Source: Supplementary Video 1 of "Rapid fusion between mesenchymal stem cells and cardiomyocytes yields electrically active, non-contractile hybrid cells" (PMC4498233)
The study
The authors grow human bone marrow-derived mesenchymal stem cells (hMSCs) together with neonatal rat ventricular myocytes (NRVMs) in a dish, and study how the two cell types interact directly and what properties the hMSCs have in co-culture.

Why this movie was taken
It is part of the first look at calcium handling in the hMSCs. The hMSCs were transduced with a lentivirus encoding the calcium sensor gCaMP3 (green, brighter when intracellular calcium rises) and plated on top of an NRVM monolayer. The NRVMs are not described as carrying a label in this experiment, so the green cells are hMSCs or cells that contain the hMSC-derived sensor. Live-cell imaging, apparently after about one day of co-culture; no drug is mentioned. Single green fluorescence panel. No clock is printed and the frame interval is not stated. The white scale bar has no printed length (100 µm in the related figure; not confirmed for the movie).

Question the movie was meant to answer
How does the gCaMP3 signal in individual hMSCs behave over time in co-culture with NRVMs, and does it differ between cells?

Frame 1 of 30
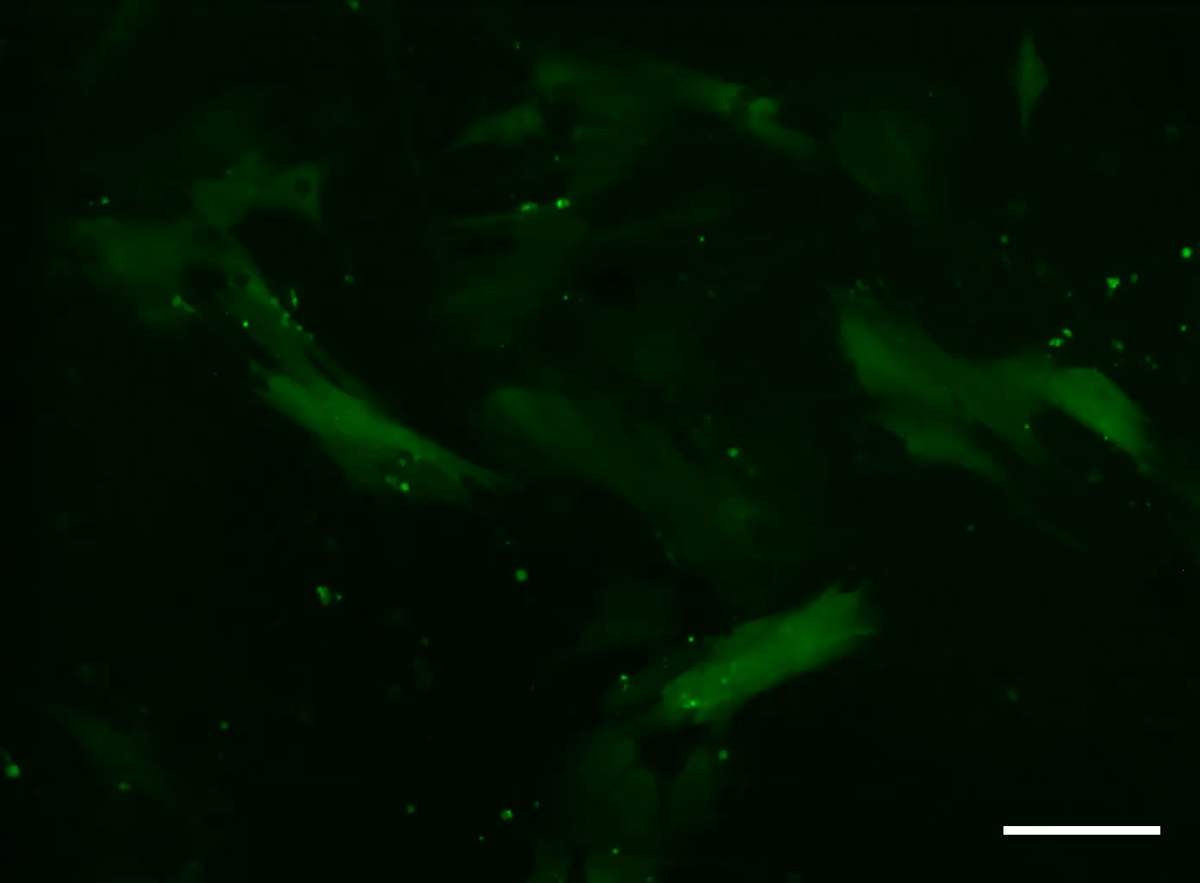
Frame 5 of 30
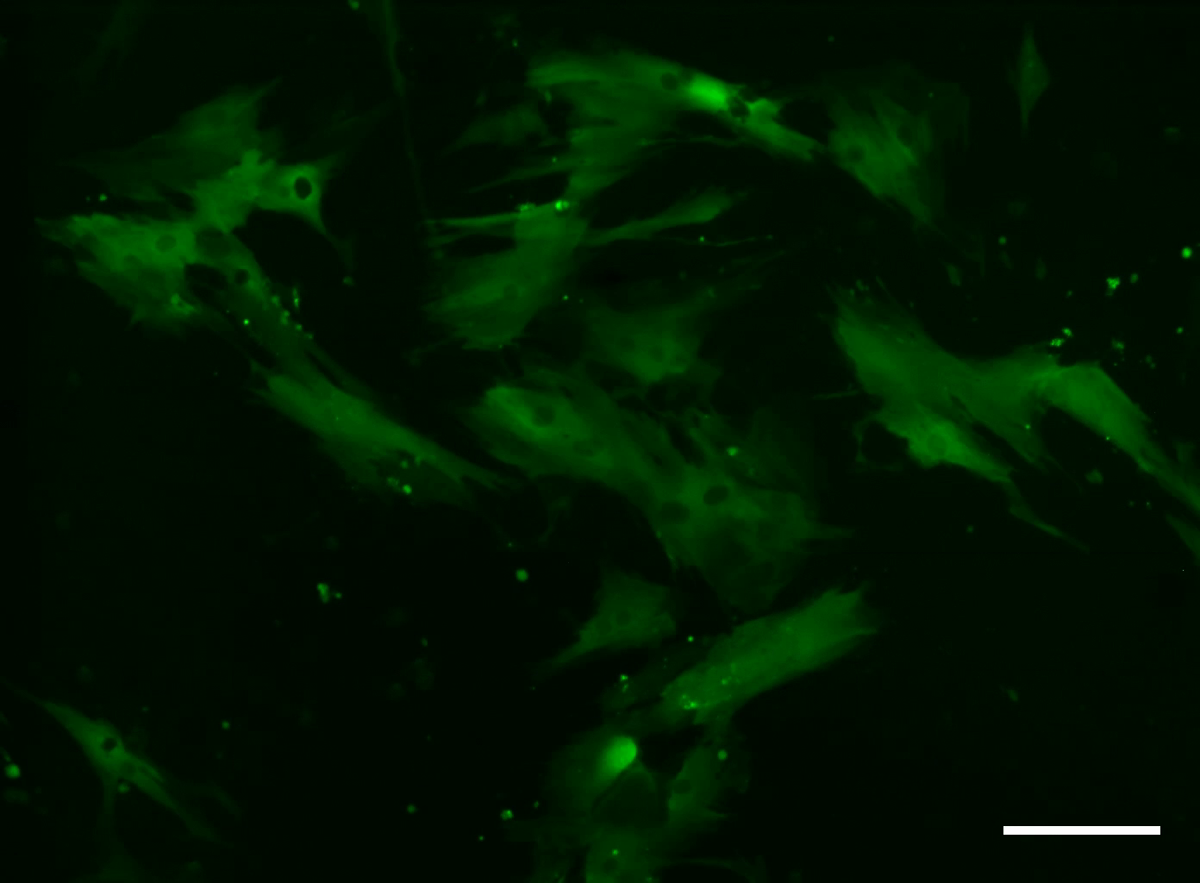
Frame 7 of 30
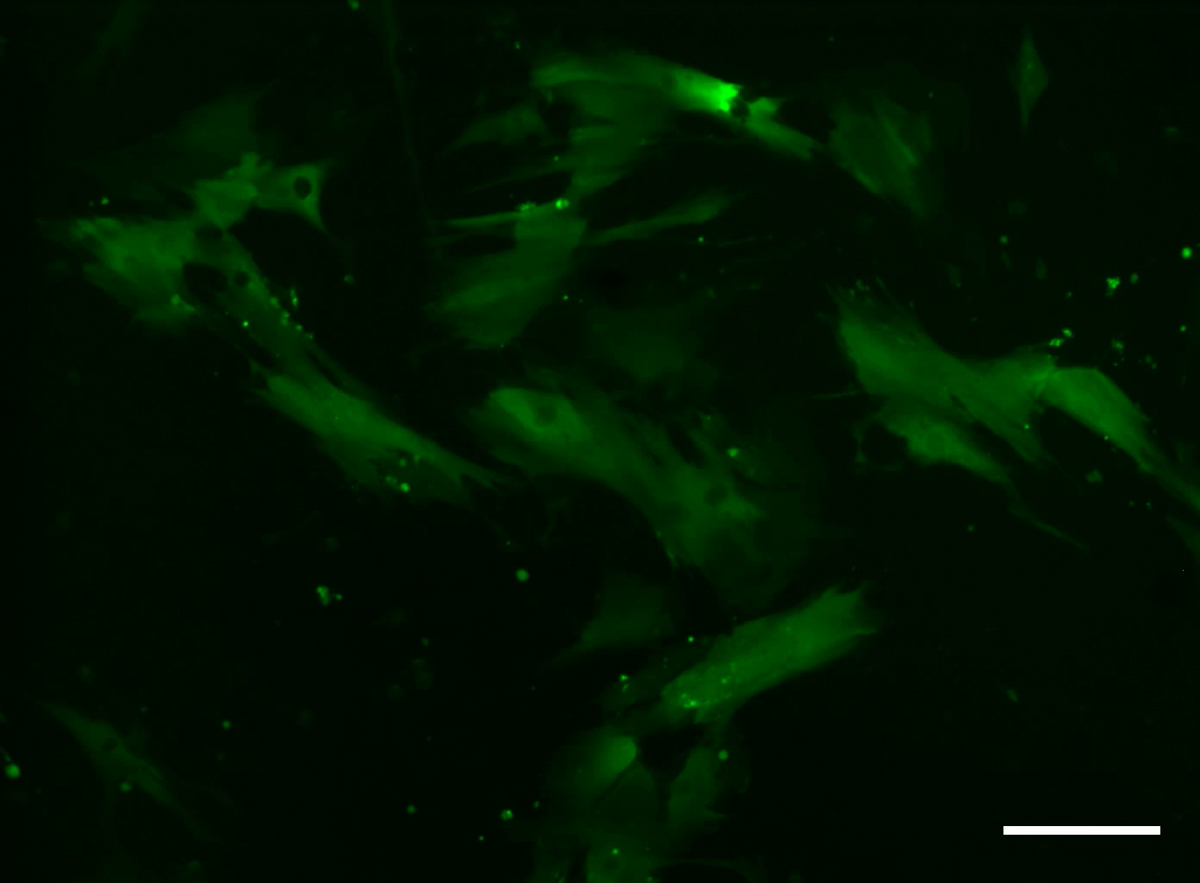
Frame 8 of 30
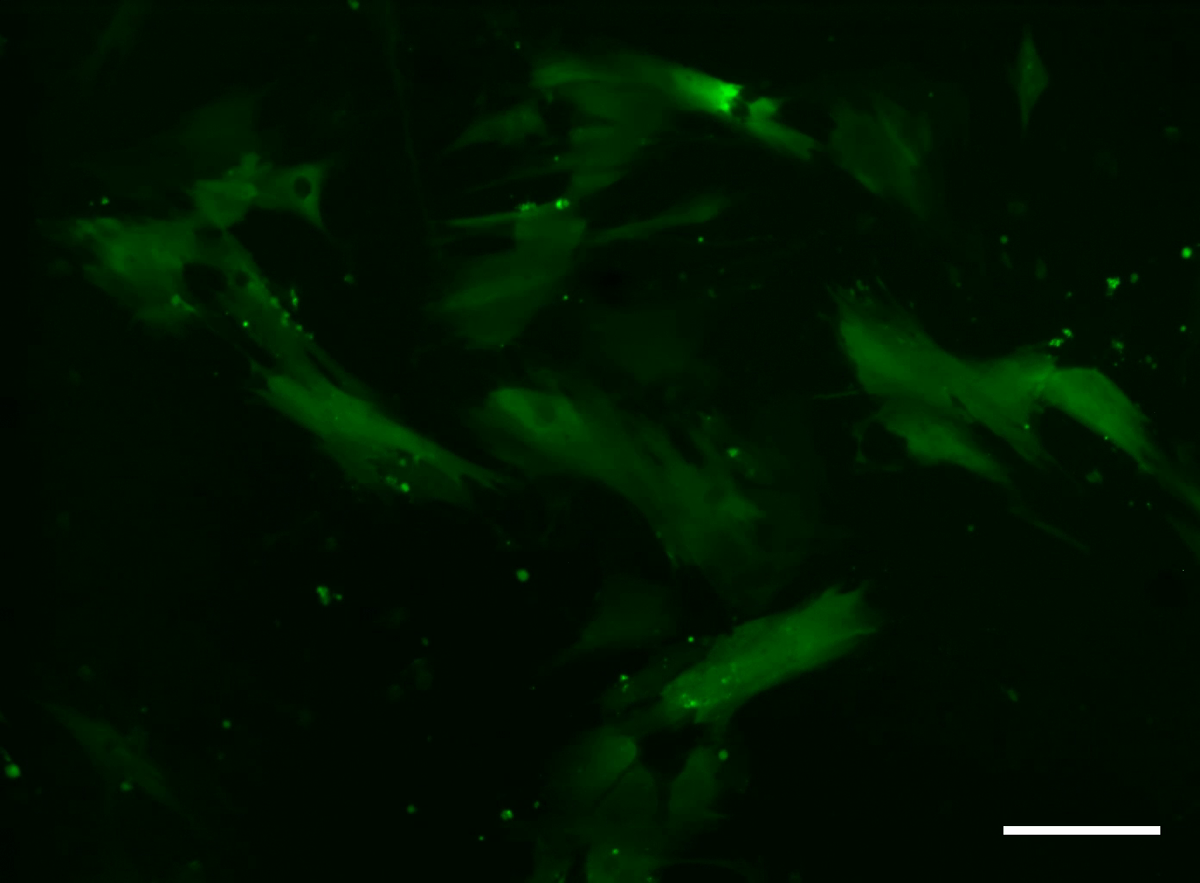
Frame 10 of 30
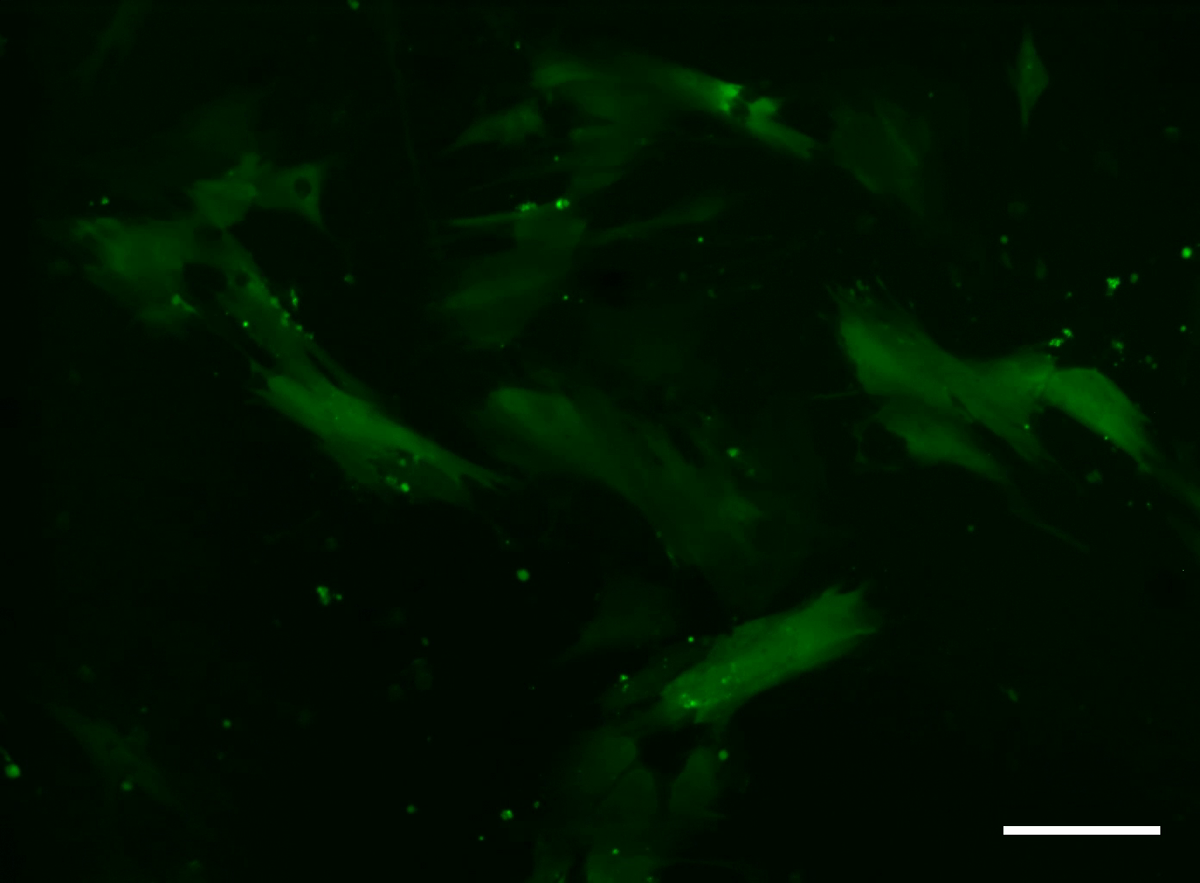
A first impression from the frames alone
Response class seems to follow resting sensor brightness: the dimmest cells respond fast, the moderately bright cells slowly, and most of the brightest hardly at all. Seen: the faint cell and the isolated spindle-shaped cell are nearly invisible at rest, rise sharply and reset. The large clustered cells are bright at rest and clear slowly. The bright elongated cells barely change. Established: a genetically encoded sensor also buffers calcium, and gCaMP3 can saturate. Inference: one variable, the amount of sensor per cell, might produce what looks like three cell types. Alternatively, dim responders may be myocytes or hybrids holding diluted sensor from hMSCs, and bright steady cells may be unfused hMSCs with the full load. Both readings change how the heterogeneity is interpreted. The small rounded cell is dim yet slow, and the diamond-shaped cell is small and not very bright yet steady, so the relation is imperfect.

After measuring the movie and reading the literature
Dimmer flashing cells mostly recover faster
Among 16 flashing cells or cell parts in one field of stem cells and heart cells, those with a weaker resting calcium-sensor signal rose more in proportion and mostly recovered faster, but brightness did not separate silent from flashing cells and the cause is untested.

Only the stem cells were given the sensor, so a green cell is a stem cell or has received its contents. The first reader proposed that sensor amount alone yields fast, slow and silent cells. The decisive tests (sensor load, fusion label, low-buffering dye) cannot be run on this movie.

What is seen: in one field, resting signal correlates with decay time (rho 0.70) and inversely with fold change (-0.76) over 16 merged flashing regions. Leave-one-out and gamma checks on the 18 unmerged regions keep the decay trend. It is mainly a dim, fast group: 6 of the 8 fast regions are at F0 8-11, and above F0 13 the decay trend is absent (n = 9, rho 0.22). Silence does not follow brightness strictly: 3 of 5 silent cells match a responder that keeps climbing. No other movie reproduced the full rule; Video 4 shows the fold-change part but not faster decay, and Video 3 has dim areas that are slow or nearly silent.

Two checks run after the first draft weaken my earlier reading. If dimness came simply from dilution into more myocyte cytoplasm, larger cells should be dimmer and faster. Area is unrelated to brightness (rho -0.05) and larger cells are slower (0.56, n = 16). And the brighter part of a cell is slower in 14 of 15 regions, so some of the relation could be geometry or optics rather than cell type.

I therefore separate two questions. Silence is probably explained by not being fused: the paper counts 96.7% of hybrids and 1.3% of unfused cells flashing, and marker staining agrees. Fusion itself is unseen in this movie, and brightness is no safe proxy: Fig. 2D/E has brighter silent examples, but in Fig. 4B the unfused cell is the dim one. For speed among flashing cells no cause is shown. Size/thickness is my slight favourite; fusion degree remains possible, since sensor spreads on fusion and fused cells have intermediate calcium current; buffering is also possible, and summed signal tracks decay (0.85), though area feeds into that number.

The nearest opened paper is the source, which has flashing, fusion and sharing but, in what I read, no brightness-kinetics relation. Calcium buffering by GCaMP is discussed in neuronal papers. What is left is a modest correlation in 16 regions of one movie, mainly a caution when comparing fold change or decay between such cells.

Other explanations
Speed among flashers:
1. Dilution/degree of fusion, about 25%. For: in one Video 2 fusion the hMSC region falls from about 125 to 35-55 as the partner lights up (Fig. 6B). Fused Ca2+ currents lie between hMSC and NRVM. Against: dilution into more cytoplasm would, simply, make larger cells dimmer and faster; area vs F0 is -0.05 and larger cells are slower. The Video 2 neighbour also dims over hours, so bleaching or motion contributes.
2. Sensor buffering/saturation, about 20%. For: F0 vs tau; area-summed F0 vs tau rho 0.85, n = 16 (but area alone contributes). Against: equal F0, twofold decay difference; rightBig climbs on each beat from F0 28.8, so that level is no ceiling; Video 4. Needs a reference fluorophore: cannot be run.
3. Resting calcium/incomplete recovery, about 10%. rightBig's baseline rises by 30, but F0 is from before the first beat shown.
4. Chance, selection of regions or encoding, about 10%: one field, hand-chosen boxes; gamma alone does not remove it.
For silence, sensor overload is about 5%: 3 of 5 silent cells are only mid-bright.

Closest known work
Nearest opened: PMC4498233 (source). Same: these cells, flashing tied to fusion, sensor sharing. Left as new: only the within-field relation of resting signal to fold change and decay (16 regions, one movie).
PMC9699699 (opened, passages): GCaMP side effects, including possible buffering, in neurons; no hybrids.
PMC10998915 (opened, passages): GCaMP6s alters neuronal activity, buffering proposed; cites 'Calcium sensors are calcium buffers'. Neurons, no brightness-decay plot in the passages read.
PMC7606991 and PMC5138832: abstract openings only (GECIs as buffers; slow GCaMP kinetics).
Eight searches found no such plot in hMSC-myocyte hybrids; openly licensed titles/abstracts only.

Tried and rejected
Tests that could not be run: sensor load, fusion state, thickness, resting calcium, a low-buffering dye. Came out against: dilution by area; Video 4 decay (31); F0 > 13 subset (31); strict class order (25). Within-cell control: my first fit gave a small effect (14 of 18 slower, tau x1.18 for F0 x2.1), but the simpler per-region measure gives 14 of 15, so I withdraw the earlier statement that dim cells show none. Within-cell log slope median 0.24 vs 1.0 between cells, 0.73 without right cells (31). First boxes missed the spindle (12); replaced (25). Clipping and gamma rejected as full causes. Steady regions change by 3 units or less (25), so bleaching is small. Decay is coarse (about 7 frames per beat); tau 11.7 for rightBig is not reliable. Boxes hand-chosen, not blinded.

